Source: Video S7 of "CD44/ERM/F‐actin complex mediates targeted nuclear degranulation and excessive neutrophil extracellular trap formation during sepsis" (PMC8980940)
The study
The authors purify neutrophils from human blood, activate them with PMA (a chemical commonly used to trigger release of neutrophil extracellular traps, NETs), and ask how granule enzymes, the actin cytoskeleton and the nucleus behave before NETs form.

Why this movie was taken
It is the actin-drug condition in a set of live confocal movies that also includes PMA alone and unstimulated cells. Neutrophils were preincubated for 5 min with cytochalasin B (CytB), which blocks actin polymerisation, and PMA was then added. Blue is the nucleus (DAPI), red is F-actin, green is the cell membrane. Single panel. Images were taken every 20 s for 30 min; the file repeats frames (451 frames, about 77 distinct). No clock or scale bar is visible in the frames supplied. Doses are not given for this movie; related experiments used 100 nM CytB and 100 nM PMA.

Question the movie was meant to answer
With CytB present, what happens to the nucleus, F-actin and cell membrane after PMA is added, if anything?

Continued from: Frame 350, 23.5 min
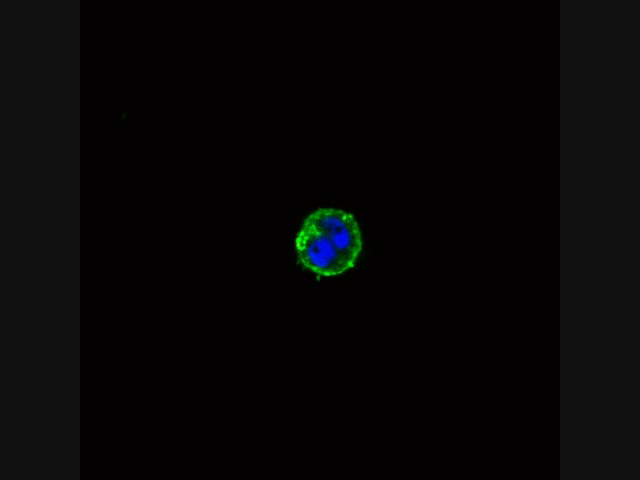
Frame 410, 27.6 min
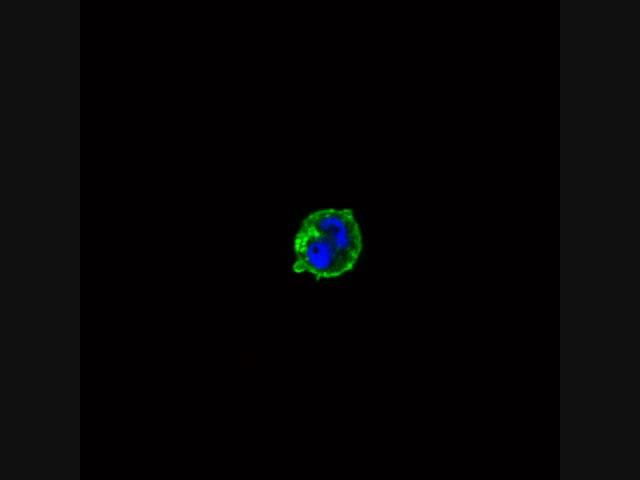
The neutrophil now forms a true bleb, its clearest surface change so far. No bulge is seen through 26.2 min; by about 26.4 min a thin membrane loop lifts off beside the patch of nubs, it is a small membrane-bounded bulge at 26.9 min, and at 27.6 min it is larger and rounder, still joined to the cell. Similar nuclear views at 26.2 and 26.9 min differ in whether it is present, so section level alone explains it poorly. Cytoplasmic pressure is probably pushing out membrane where the cytochalasin-weakened cortex holds it loosely. In other cells, a cortex thought to re-form under the bleb pulls it back (PMC4632591); no F-actin is detectable here. PMA-driven membrane traffic or early cell injury could contribute.

A lower bulge at the upper edge, near earlier puncta, appears at 27.6 min and may be a second bleb or a fold. The thin lower projection persists.

The bleb contains no DAPI signal and the lobes stay compact, so this is neither NET release nor evident chromatin swelling. The F-actin focus is now barely distinguishable.

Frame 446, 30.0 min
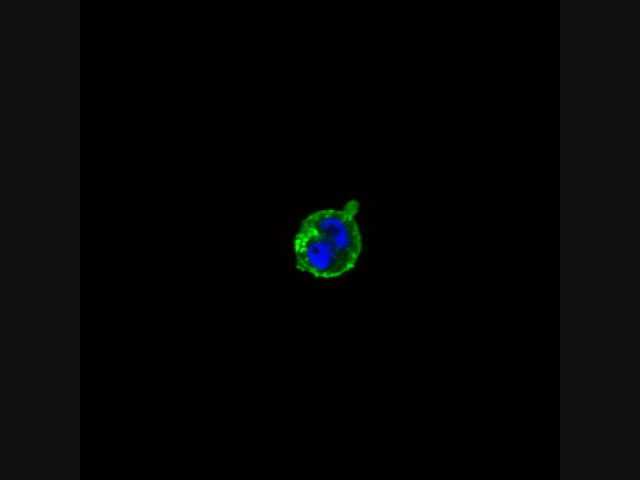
The neutrophil's membrane is now blebbing dynamically: one bleb collapses while another grows. The lower bleb shrinks from about 28.0 min, mostly by 28.4 min, leaving wrinkled membrane at the cell edge. Meanwhile the ambiguous upper bulge lengthens steadily from 27.6 min and becomes a round-headed bleb on a narrower base by 30.0 min, reaching out by nearly half the cell's radius, so it was more likely an early bleb than a fold. The nuclear view shifts only slightly and later comes back close to that of 28.0 min without the lower bleb refilling, so these are probably real shape changes.

Cytoplasmic pressure probably inflates membrane where cortical support is weak, and opening the second bleb may have relieved the first. Retraction usually uses actin and myosin; no F-actin is detectable here, though a sparse remnant could be missed. PMA-driven signalling or early injury remains possible. The new bleb is still attached and contains no DAPI signal.

Both lobes remain condensed, and no cortical F-actin ring re-forms. With cytochalasin B, this cell therefore shows late surface blebbing without visible nuclear decondensation or NET release within 30 minutes. Whether cytochalasin prevented those steps requires matched cells given PMA alone.

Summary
A neutrophil's cortical F-actin normally supports its membrane and drives spreading. In other work, PMA activates protein kinase C and the NADPH oxidase, and chromatin later swells before a NET is released. Here, with cytochalasin B present, one neutrophil stays round and unpolarised. From 0 min its F-actin appears only as a small edge focus, with no detectable cortical ring. The focus dims by about half within some four minutes and is hardly distinguishable by 22.3 min. Until about 17 min the nucleus alternates between close-set and widely spaced views (4.9 and 9.4 min); afterwards the shifts are smaller. These repeated reversals probably reflect different section levels through one stable, folded nucleus. Its lobes remain condensed.

The surface changes late. A thin membrane projection appears at about 12 min and stands out at 14.6 min, and neighbouring nubs become distinct. A bleb emerges at about 26.4 min and collapses from 28.0 min, while a second grows from 27.6 min to a round-headed bleb by 30.0 min. Cytoplasmic pressure acting on a weakened cortex is the probable cause. No DNA is seen outside the cell.

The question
With CytB present, the nucleus keeps compact lobes from 0.0 to 30.0 min, without evident swelling or NET release. F-actin forms no ring or protrusion, and its single focus fades (0.0, 4.9, 14.6 and 30.0 min). It fades in every nuclear view, so filament loss or bleaching explains this better than section depth. The membrane remains closed but develops small projections (14.6 min) and later blebs (26.4 to 30.0 min).

The movie answers the descriptive question clearly for this cell, but answers the causal one only partly. In the study's PMA-alone movie a nucleus enlarges several-fold, but that nucleus is already rounded and unlobed at the start, so the cells are not matched. In other work, cytochalasin D reduced PMA-induced NETs when added up to 15 min after PMA (PMC6138659), which fits an early need for actin. One cell followed for 30 minutes cannot show that CytB prevented nuclear change, nor can it separate the effects of PMA from those of CytB on the membrane.

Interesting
The lower bleb shrinks as the upper one grows (28.0 to 30.0 min). The two may share cytoplasmic pressure, so opening one relieves the other; confidence is low from one pair. Volumetric imaging of many cells, with a myosin inhibitor and altered osmolarity, could test this, alongside CytB alone to see whether PMA is needed.

The membrane label fills the final bleb diffusely, without the clear bright rim that the lower bleb showed. The bleb may contain fine membranes or vesicles, or the section may graze its surface; confidence is low. Z-stacks with a cytosolic dye and granule markers such as CD63 or CD66b would distinguish these, and annexin V with a viability dye would check for injury.

A cluster of membrane profiles stays beside the F-actin focus and nucleus throughout, even as the F-actin signal fades. Its place may be held by microtubules rather than actin. I am fairly sure it persists, but its identity and anchoring are guesses. Golgi, endosome and centrosome markers with nocodazole would test this.

